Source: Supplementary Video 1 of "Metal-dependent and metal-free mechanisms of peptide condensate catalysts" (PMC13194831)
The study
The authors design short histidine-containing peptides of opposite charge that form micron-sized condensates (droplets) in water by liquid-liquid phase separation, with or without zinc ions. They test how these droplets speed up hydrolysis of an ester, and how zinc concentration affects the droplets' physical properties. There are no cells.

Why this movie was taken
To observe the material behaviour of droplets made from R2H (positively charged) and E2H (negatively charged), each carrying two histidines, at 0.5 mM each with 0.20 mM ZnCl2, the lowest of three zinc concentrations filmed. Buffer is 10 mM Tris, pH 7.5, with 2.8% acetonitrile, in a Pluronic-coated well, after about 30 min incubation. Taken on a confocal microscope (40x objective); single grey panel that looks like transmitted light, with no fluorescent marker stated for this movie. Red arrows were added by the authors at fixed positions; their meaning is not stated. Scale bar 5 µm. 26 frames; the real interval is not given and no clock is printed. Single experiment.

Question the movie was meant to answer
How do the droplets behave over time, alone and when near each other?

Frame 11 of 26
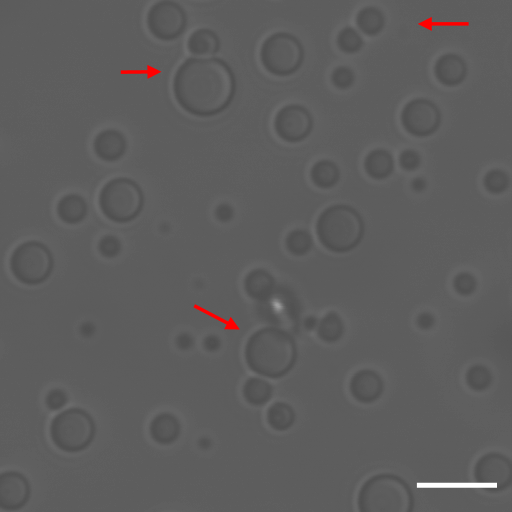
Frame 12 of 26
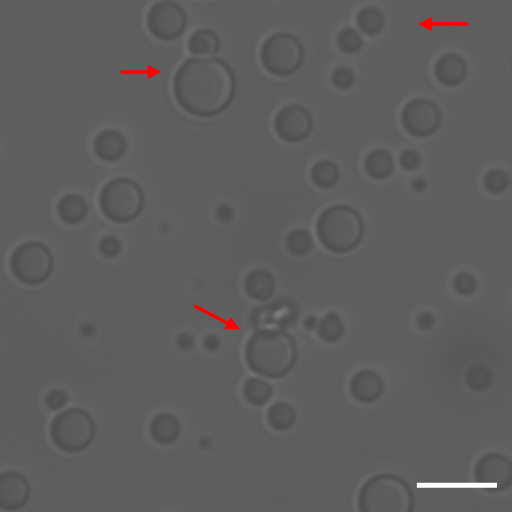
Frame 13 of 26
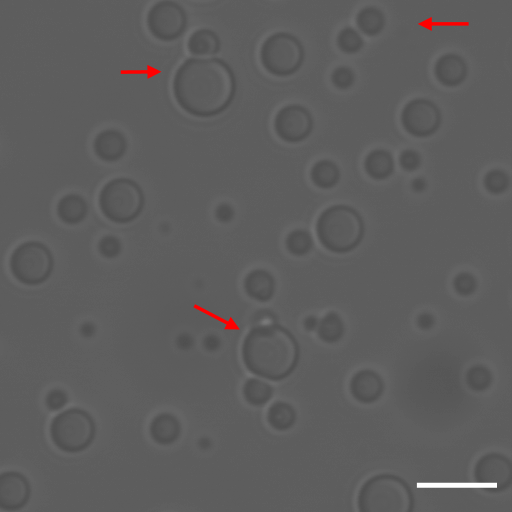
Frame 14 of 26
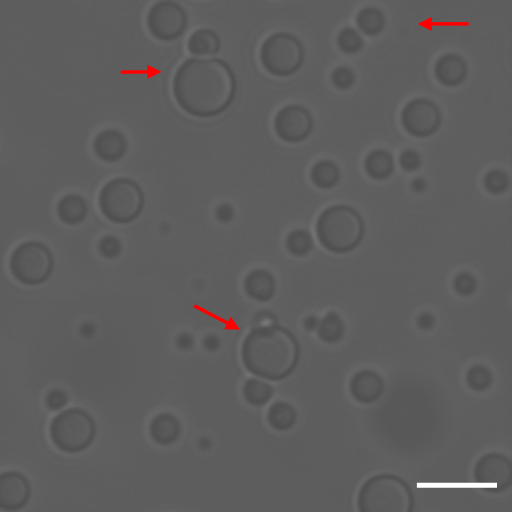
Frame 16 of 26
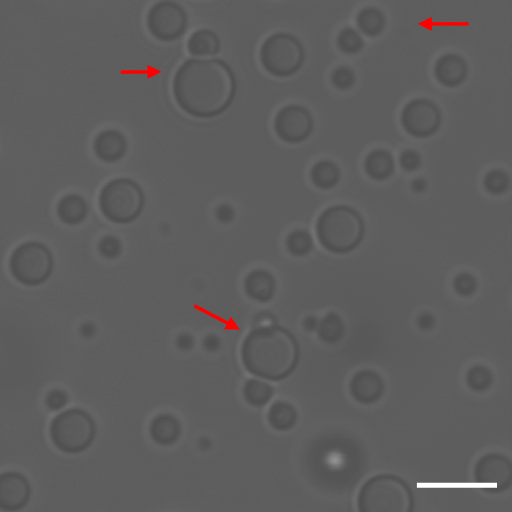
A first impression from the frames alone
A non-fusing chain becomes foam-like: the middle droplet turns wedge-shaped between two flat faces. Seen: the newcomer is nearly round when it settles at frame 11. After the lower fusion (12-13) enlarges the top droplet, the middle droplet loses its round shape, and by about frames 16-26 it is wedge-like, with a flat face toward the big droplet and a second toward the newcomer. A thin bright line remains at each face and none of the three merge. Known: flat faces without fusion occur in emulsions where a stable thin film separates soft, weakly adhesive droplets. Inference: these condensates may keep a metastable buffer film, perhaps stabilised by net surface charge or adsorbed peptide or Pluronic. They would then be soft enough to deform yet resist merging, although fusions elsewhere show the material flows. Caveat: overlapping fringes and a slow focus drift can exaggerate straight edges.

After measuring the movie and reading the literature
Unfused droplet contact; second flat face is optical
A small peptide droplet keeps a straight, unfused edge against a larger neighbour, sharper after that neighbour grew by fusion, but whether it is truly squashed is untested, and its second 'flat face' toward a newcomer is explained by overlapping light halos.

What could not be tested comes first: one transmitted-light plane, with no stacks, dyes or charge data, cannot show a water film, its cause, or whether a droplet is truly squashed.

Peptide condensates are judged liquid when they fuse. The first reader saw a middle droplet squeezed into a wedge between two flat faces. Of the two faces, one survives, in part.

The edge toward the large droplet is there from frame 1, not from frame 11. At that stage round droplets with overlapping halos give similar rim insets with one of two large templates, so it is not proof of deformation. When the large droplet fuses at frames 12-13 its radius steps from 25.9 to 28.8 px, the centres stay about 40.5 px apart, and the middle droplet's contour toward it falls from 11.5 to 10.0 px. Halo addition does not reproduce the inward edge at frames 16 and 24. Yet unequal spheres touching on a floor would sit at almost the measured spacing, so flattening is not required. Later sharpening goes with a focus change and appears in another pair.

The second face fails. The newcomer stays about 6 px (0.4 µm) away, the bright line equals about two summed halos, and round synthetic droplets give the same edge, 14.0-14.6 px against 14.0-14.3 px in frames 11-19. It appears on arrival, before the fusion. 'Foam-like' is not supported, and the wedge repeats in 0 of 4 other movies.

What remains is that contact need not mean immediate fusion. Of 4 touching pairs measured here, 2 are merged by the end, only 1 of them unaided (the upper pair, at frame 22); 2 stay apart. Overlap clearly beyond simple touching is found in 1 of 4, the same upper pair, whose partner may sit at another height. In other movies straight contacts appear in 2 of 4: one lasting pair in Video 2 and two in zinc-free Video 4 that are single droplets one frame later. A slowly draining water film is an inference; charge, adsorbed peptide and Pluronic are untested.

The source paper's passages, Fig. 2, the SI keyword hits and the review file speak only of coalescence; Figs 1 and 3-6 were not opened. The nearest known paper, PMC13001102, already reports 'flattened interfacial contact areas' without coalescence in another coacervate. Left as new is only a peptide-zinc example with some later mergers.

Verdict: a minor new case of a known kind. Two-colour confocal stacks would decide between flattening and overhang.

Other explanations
1. Projection of touching unequal spheres on a floor, at distance 2*sqrt(R1*R2): after fusion 40.5-41.8 px against 40.0-40.9 px measured. Fits B-M within about 1 px without flattening. Against: D (+2.8 to +3.7 px) and Video 2's bottom pair (+1.9 to +2.8 px, a check, jumpy rim values). About 50% as the account of the B-M overlap.
2. Halo overlap alone: about 90% for M-N. For B-M it may explain much of the edge before fusion (frame 5), not the inward edge after frame 13; about 15%. Refraction at contacts is not additive, so this control is imperfect.
3. Focus drift alone: explains slow change after frame 14, not the step at 12-13; about 5% for the step.
4. Gel-like arrest: 10%; D re-rounds after merging and the paper reports 84.9% FRAP recovery at 0.20 mM Zn.
5. Lasting foam-like film held by net charge, peptide or Pluronic: untested, about 10%; 2 of 4 pairs merging speaks against permanence.

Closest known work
Nearest, opened at passages: PMC13001102, PEG-polyoxometalate coacervates in concentrated CaCl2: adjacent droplets in contact show 'flattened interfacial contact areas' without coalescing. Same phenomenon in print; differs in chemistry, molar divalent salt and years-long stability. What is left as new is only the peptide-zinc example and that some pairs later merge.
PMC8811844 (opened at passages): juxtaposed non-fusing FUS LC condensates with a distinct interface; cold-formed protein.
PMC11053090 (opened at passages): peptide coacervate zeta potentials; higher charge 'could be more stable against fusion'; no flat contacts found.
PMC8924231 (opened at passages): simulated arrest by ageing; different cause.
PMC11788481 and PMC11338219: not opened, abstract openings only: metastable multidroplet states; interface crosslinks suppressing fusion.

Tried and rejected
Wedge with two real faces: rejected for the newcomer side (gap about 6 px; halos reproduce the edge). Onset after the lower fusion: rejected. Pure halo addition for B-M: not excluded before fusion (one template matches at frame 5), fails after frame 13. Pair C as independent proof: rejected, since synthetic halos give -2.0/-2.3 px at frames 11-20 against -1.7 to -2.2/-3.2 to -3.6 real. Neighbours at 340,228 and 299,241 are 4.6-7.6 px apart, not a contact, and show no flat edge. Rim insets in other movies are unreliable (values jump between rims), as is D's at frame 1 (+5.0); those rest on pictures and circle fits. A check returned no output and a check failed partway; redone in 13 and 35. Real frame interval unknown, so no lifetimes.

